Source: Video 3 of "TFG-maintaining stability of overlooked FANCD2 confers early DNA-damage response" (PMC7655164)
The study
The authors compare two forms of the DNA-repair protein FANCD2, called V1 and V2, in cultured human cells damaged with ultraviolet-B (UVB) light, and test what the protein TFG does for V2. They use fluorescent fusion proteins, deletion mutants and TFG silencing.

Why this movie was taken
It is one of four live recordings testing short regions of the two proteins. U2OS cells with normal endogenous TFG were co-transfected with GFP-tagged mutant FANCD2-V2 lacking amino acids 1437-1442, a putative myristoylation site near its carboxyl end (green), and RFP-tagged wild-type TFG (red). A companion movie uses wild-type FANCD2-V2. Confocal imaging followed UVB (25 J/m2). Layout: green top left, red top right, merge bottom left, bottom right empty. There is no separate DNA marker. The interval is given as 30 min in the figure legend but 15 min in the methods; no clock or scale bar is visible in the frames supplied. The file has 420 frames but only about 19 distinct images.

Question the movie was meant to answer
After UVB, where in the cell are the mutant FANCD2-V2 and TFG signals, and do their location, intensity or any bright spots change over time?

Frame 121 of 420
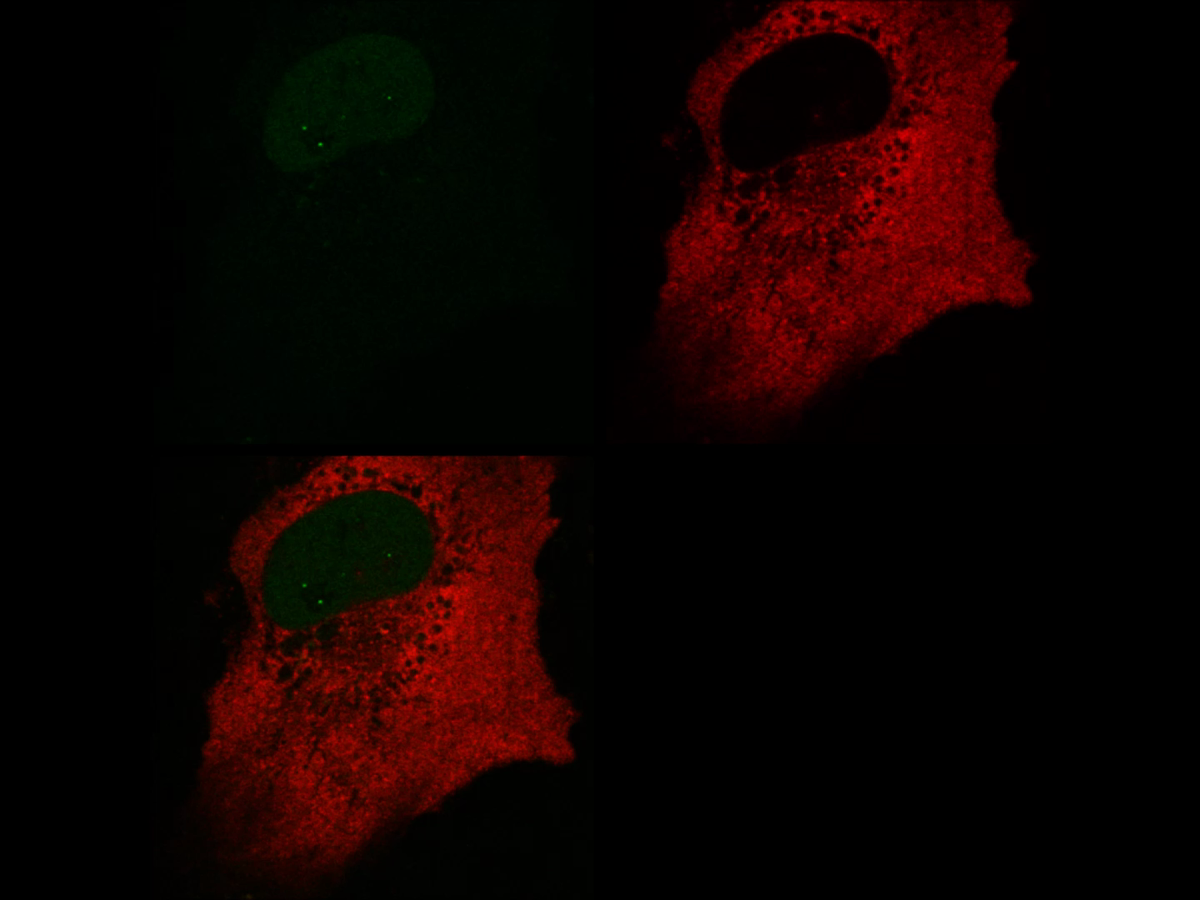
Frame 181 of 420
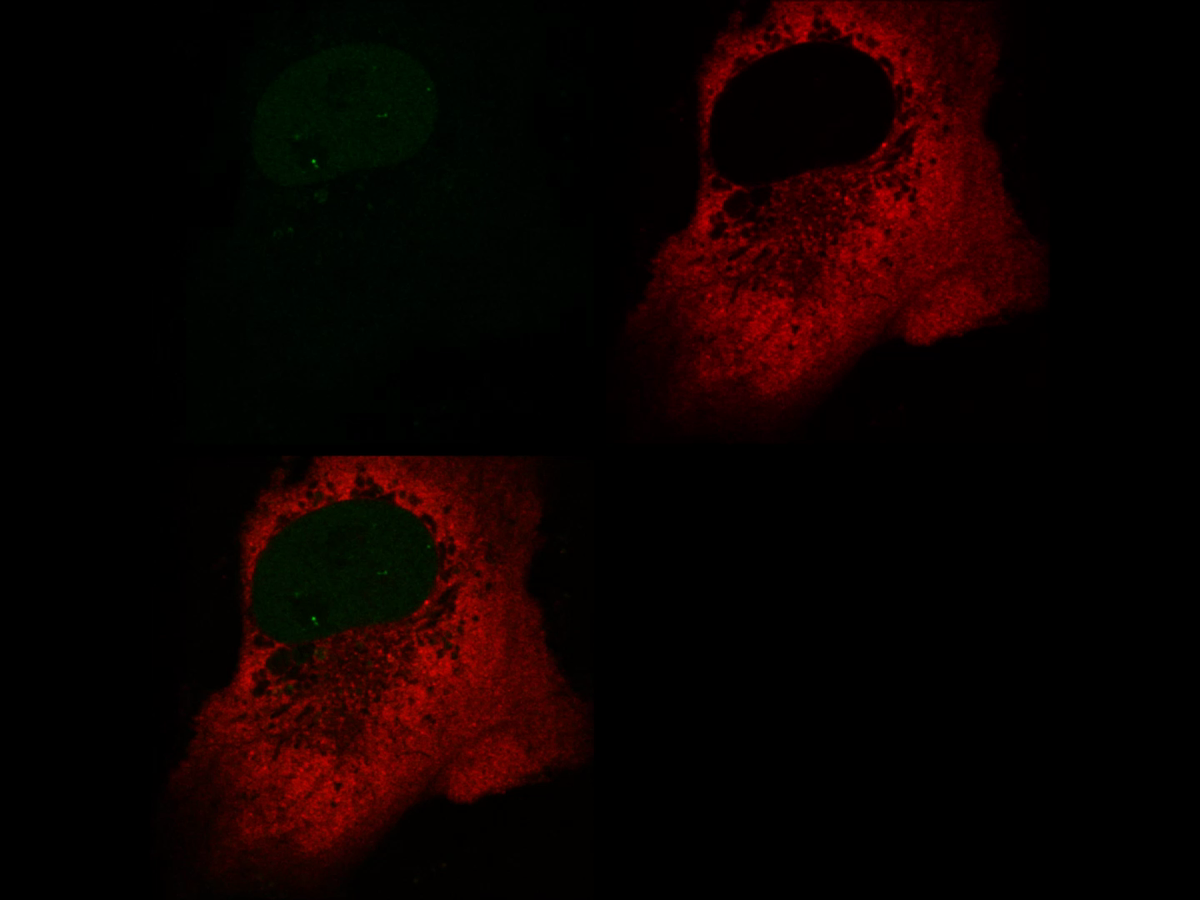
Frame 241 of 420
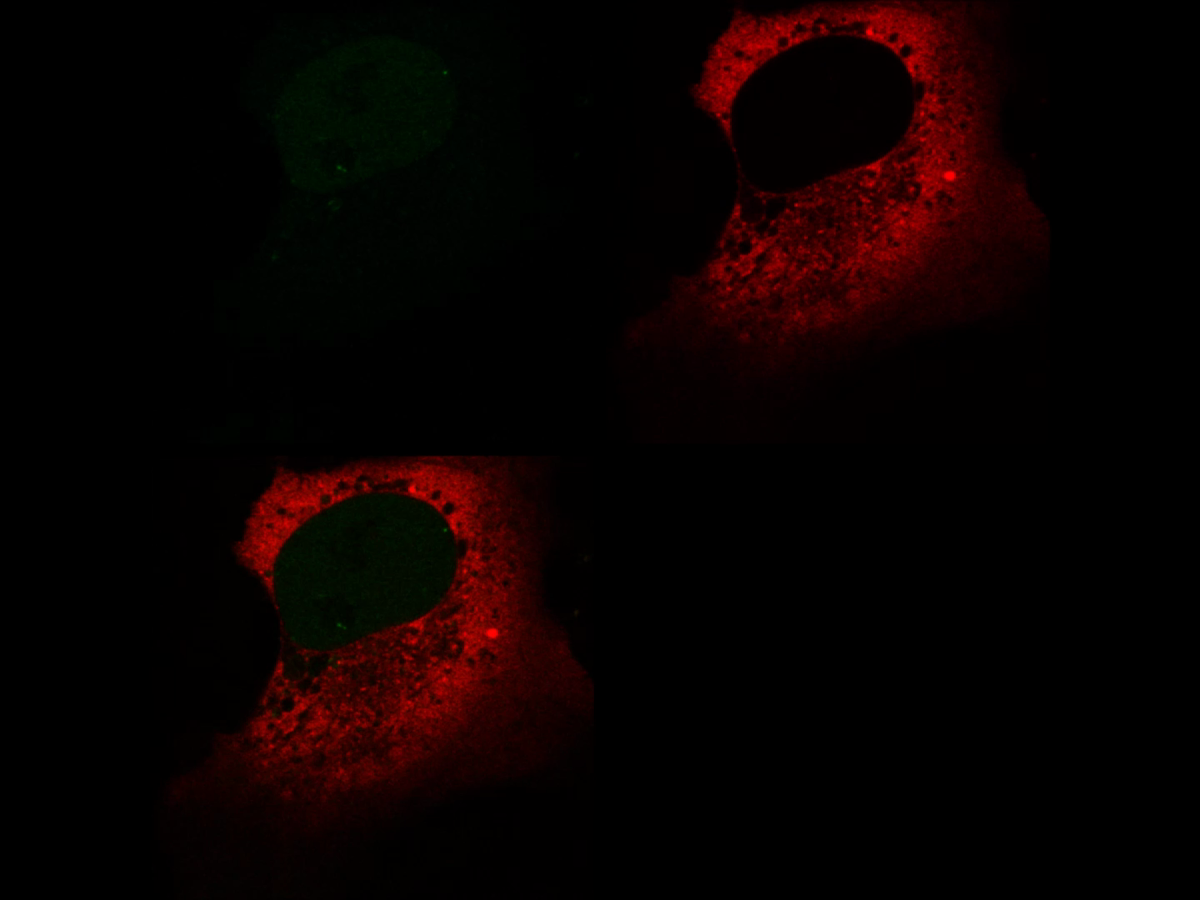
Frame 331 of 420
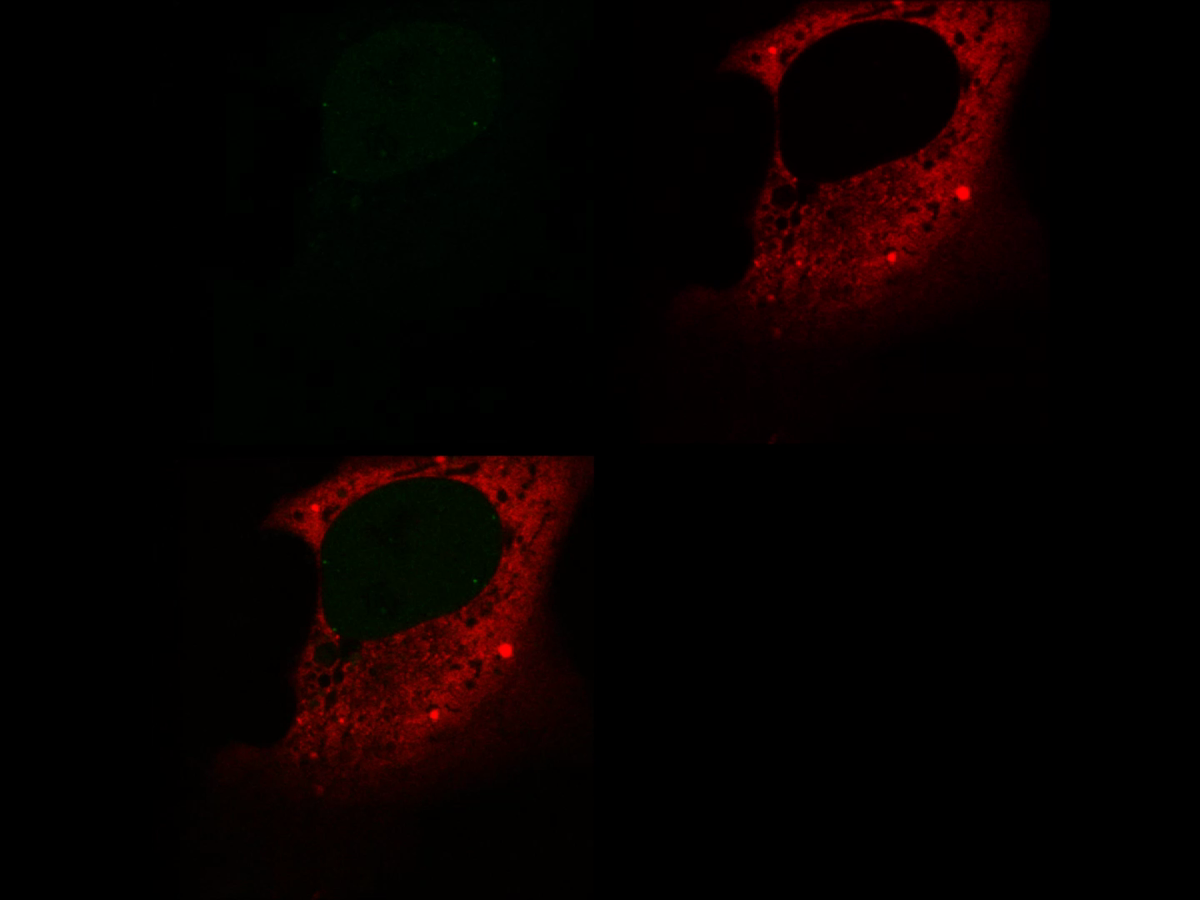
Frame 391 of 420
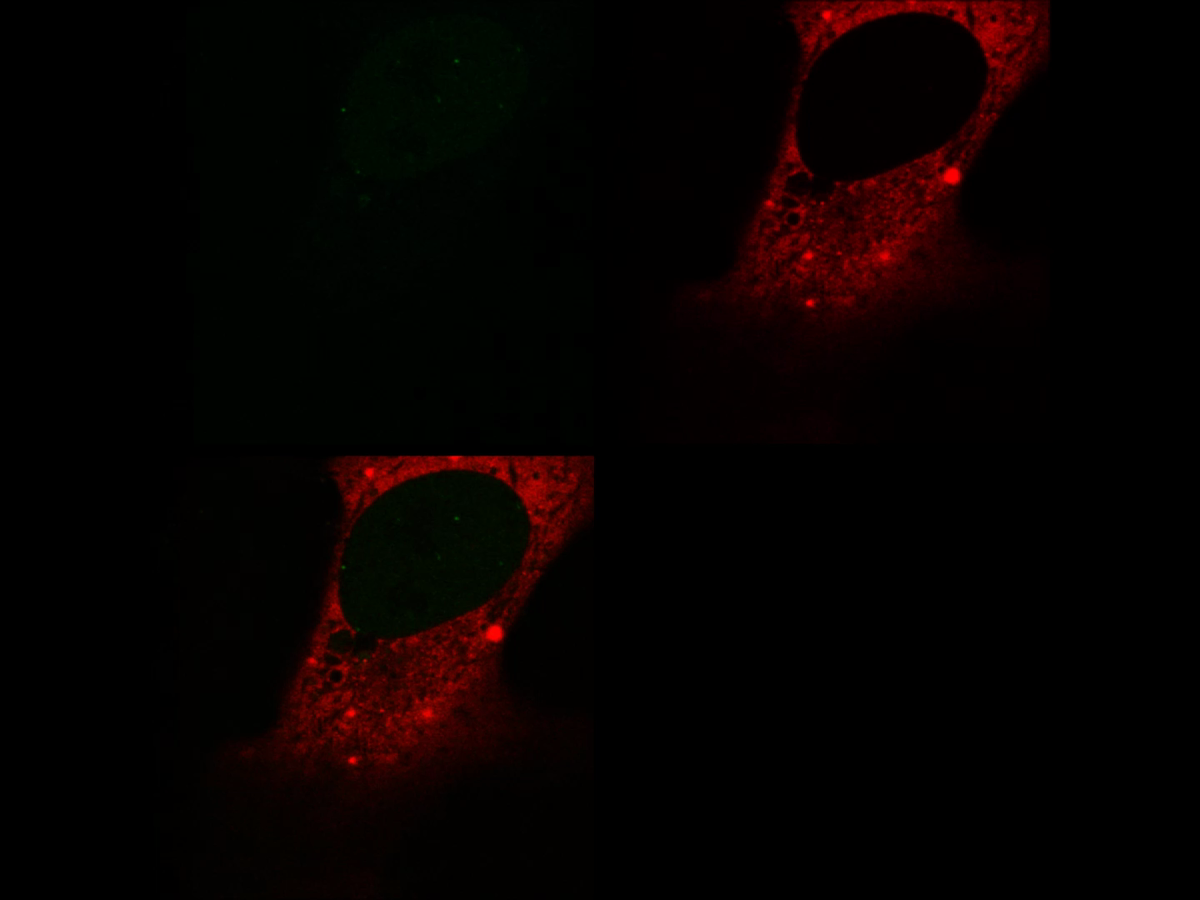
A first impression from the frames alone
TFG condenses into a few rounded bodies that grow without visible V2. The frames show small TFG grains, then one conspicuous body at frame 241 that stays round and enlarges through frame 391. More large bodies appear at 331-368, while diffuse TFG at the periphery dims. Sustained rounded growth suggests coarsening of a condensate, recruitment into an aggregate, or remodelling of ER exit sites. Overexpressed TFG is known to condense and fuse (PMC12009431), so UVB need not be the trigger. No fusion event is caught in the sampled frames. Cell contraction could raise the local TFG concentration and drive condensation, which is inference.

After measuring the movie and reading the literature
Extra TFG protein gathers into growing round bodies
In all four recordings of UVB-treated cells carrying extra red-tagged TFG, the protein collects in round bodies; in this cell it starts spread out and one body is followed growing, much as was later reported for overproduced TFG without UVB.

What cannot be tested comes first: these files contain no unirradiated cell, z-stack, FRAP or organelle marker, so the nature and cause of the bodies are inferred.

What is seen is solid. The file has 13 distinct acquisitions; one is repeated at frames 271-330. TFG is diffuse and finely grained at first. A grain is detected at frames 211-240, a definite body at 241 and five at the end. One tracked body grows from 87 to 225 pixels in half-maximum area and stays fairly round. It is clipped, so its signal gain is a lower bound; a second body does not grow between the last two images. Bodies hold about 2% of the in-plane red signal, so dimming at the periphery mostly reflects the cell shrinking or leaving the plane. Green mutant V2 is not detectable in six measured bodies, though green is near its floor.

Round TFG bodies occur in 4 of 4 movies with tagged TFG, and appear during filming in 3 of 4. They do not need the V2 deletion (Videos 2 and 4) and, in one cell, do not need TFG residues 5-100 (Video 5). In Video 2 the cell barely changes area, so contraction is not always needed. In Video 5 a dim irradiated neighbour has no visible bodies at the first image beside a seven-times brighter cell that has many: one pair, suggesting a concentration threshold. One candidate fusion is seen in Video 2.

Some measurements do not fit neatly. Onset follows, rather than accompanies, the peak of median red signal in three movies. Largest-body size goes up and down in Videos 2, 4 and 5, so steady growth is shown only for the tracked body here.

Condensation of overexpressed TFG is the best explanation (about 75%). PMC12009431 describes the same sequence without UVB and with several tags, and shows disordered TFG fragments condensing without PB1 in vitro. Fixed cells stained for endogenous TFG show no large bodies up to 3 h after UVB (Figure 4A), weak support. UVB could still contribute, and tag-driven aggregation or autophagic accumulation is not excluded.

The source paper does not discuss the bodies; Figure 3C stops before they form here, and Supplementary Figure 3 shows only constructs and silencing.

One unusual reading remains: weak recruitment of wild-type V2 (green ratio 1.15 against about 1.03 in Videos 2 and 4). Most body measurements lie within the control range, the mutant also reads slightly high (1.08 against 1.02), and bleed-through is uncontrolled, so I give it 8%.

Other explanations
1. UVB or cell-death stress triggers or speeds it (about 25% as a contributor, compatible with the main explanation). For: 4 of 4 body-bearing cells were irradiated; shrinkage in 3 of 4 (Videos 3, 4, 5). Against: 1 irradiated dim neighbour without bodies at image 1; Video 2 barely shrinks; known without UVB. Needed test, an unirradiated movie, does not exist.
2. Aggregate, autophagic accumulation, or oligomerisation by the unspecified RFP (about 15%). For: the tag is named only RFP, bodies are very bright. Against: the literature saw condensation with several tags. Needs FRAP, p62/ubiquitin and another tag; cannot be run.
3. Bodies pre-existing out of focus (about 5% as full explanation). For: one plane; non-monotonic sizes in Videos 2, 4 and 5. Against: the tracked body here grows over six distinct images, and several appear together in the flat cell of Video 2. Needs z-stacks; cannot be run.
4. Contraction as a required cause (under 10%): Video 2 speaks against it.
5. Remodelled ER exit sites: overlaps with the main explanation; no marker.
6. Saturation or display artefact (under 2%): clipping is real, but the bodies persist, move with the cell and enlarge.

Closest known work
PMC12009431 (opened), Bogus 2025, is the nearest. Same: overexpressed TFG dispersed, then sudden foci that enlarge and fuse into micron-sized bodies, with several tags; disordered fragments lacking residues 1-123 condense in vitro. Differs: HeLa, no UVB, no FANCD2, minutes rather than hours, sponge-like detail. Left as new: only the setting (irradiated U2OS, V2 co-expression) and one cell with PB1-deleted full-length-type TFG forming bodies in vivo, which that paper predicts.
PMC13276355 (opened): TRK-T3 lacking PB1 still condenses in cells; fusion oncoprotein, sheet-like.
PMC10112967 (opened by text search only): Sec bodies under salt or amino-acid stress, forming by fusion (abstract); no TFG match in the text.
PMC5310050 and PMC10703350 (not opened): aggregates or fibrils of disease-mutant TFG.

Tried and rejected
A first segmentation with a wide median background picked cell edges and vacuole rims; discarded for a round-peak detector.
Contraction as a necessary cause: rejected by Video 2 (1 cell).
"Bodies drain the diffuse TFG": not supported; they hold about 2% of the in-plane signal here (about 5% at most in Videos 4 and 5).
Need for the V2 deletion: rejected, bodies form with wild-type V2 (Videos 2, 4).
Need for TFG aa 5-100: rejected in 1 cell (Video 5), with residual endogenous TFG after silencing possible.
Steady growth as a general rule: not supported; Videos 2, 4 and 5 are non-monotonic.
Rates per hour were not calculated: interval contradictory (30 min in legend, 15 min in Methods), one image duplicated.

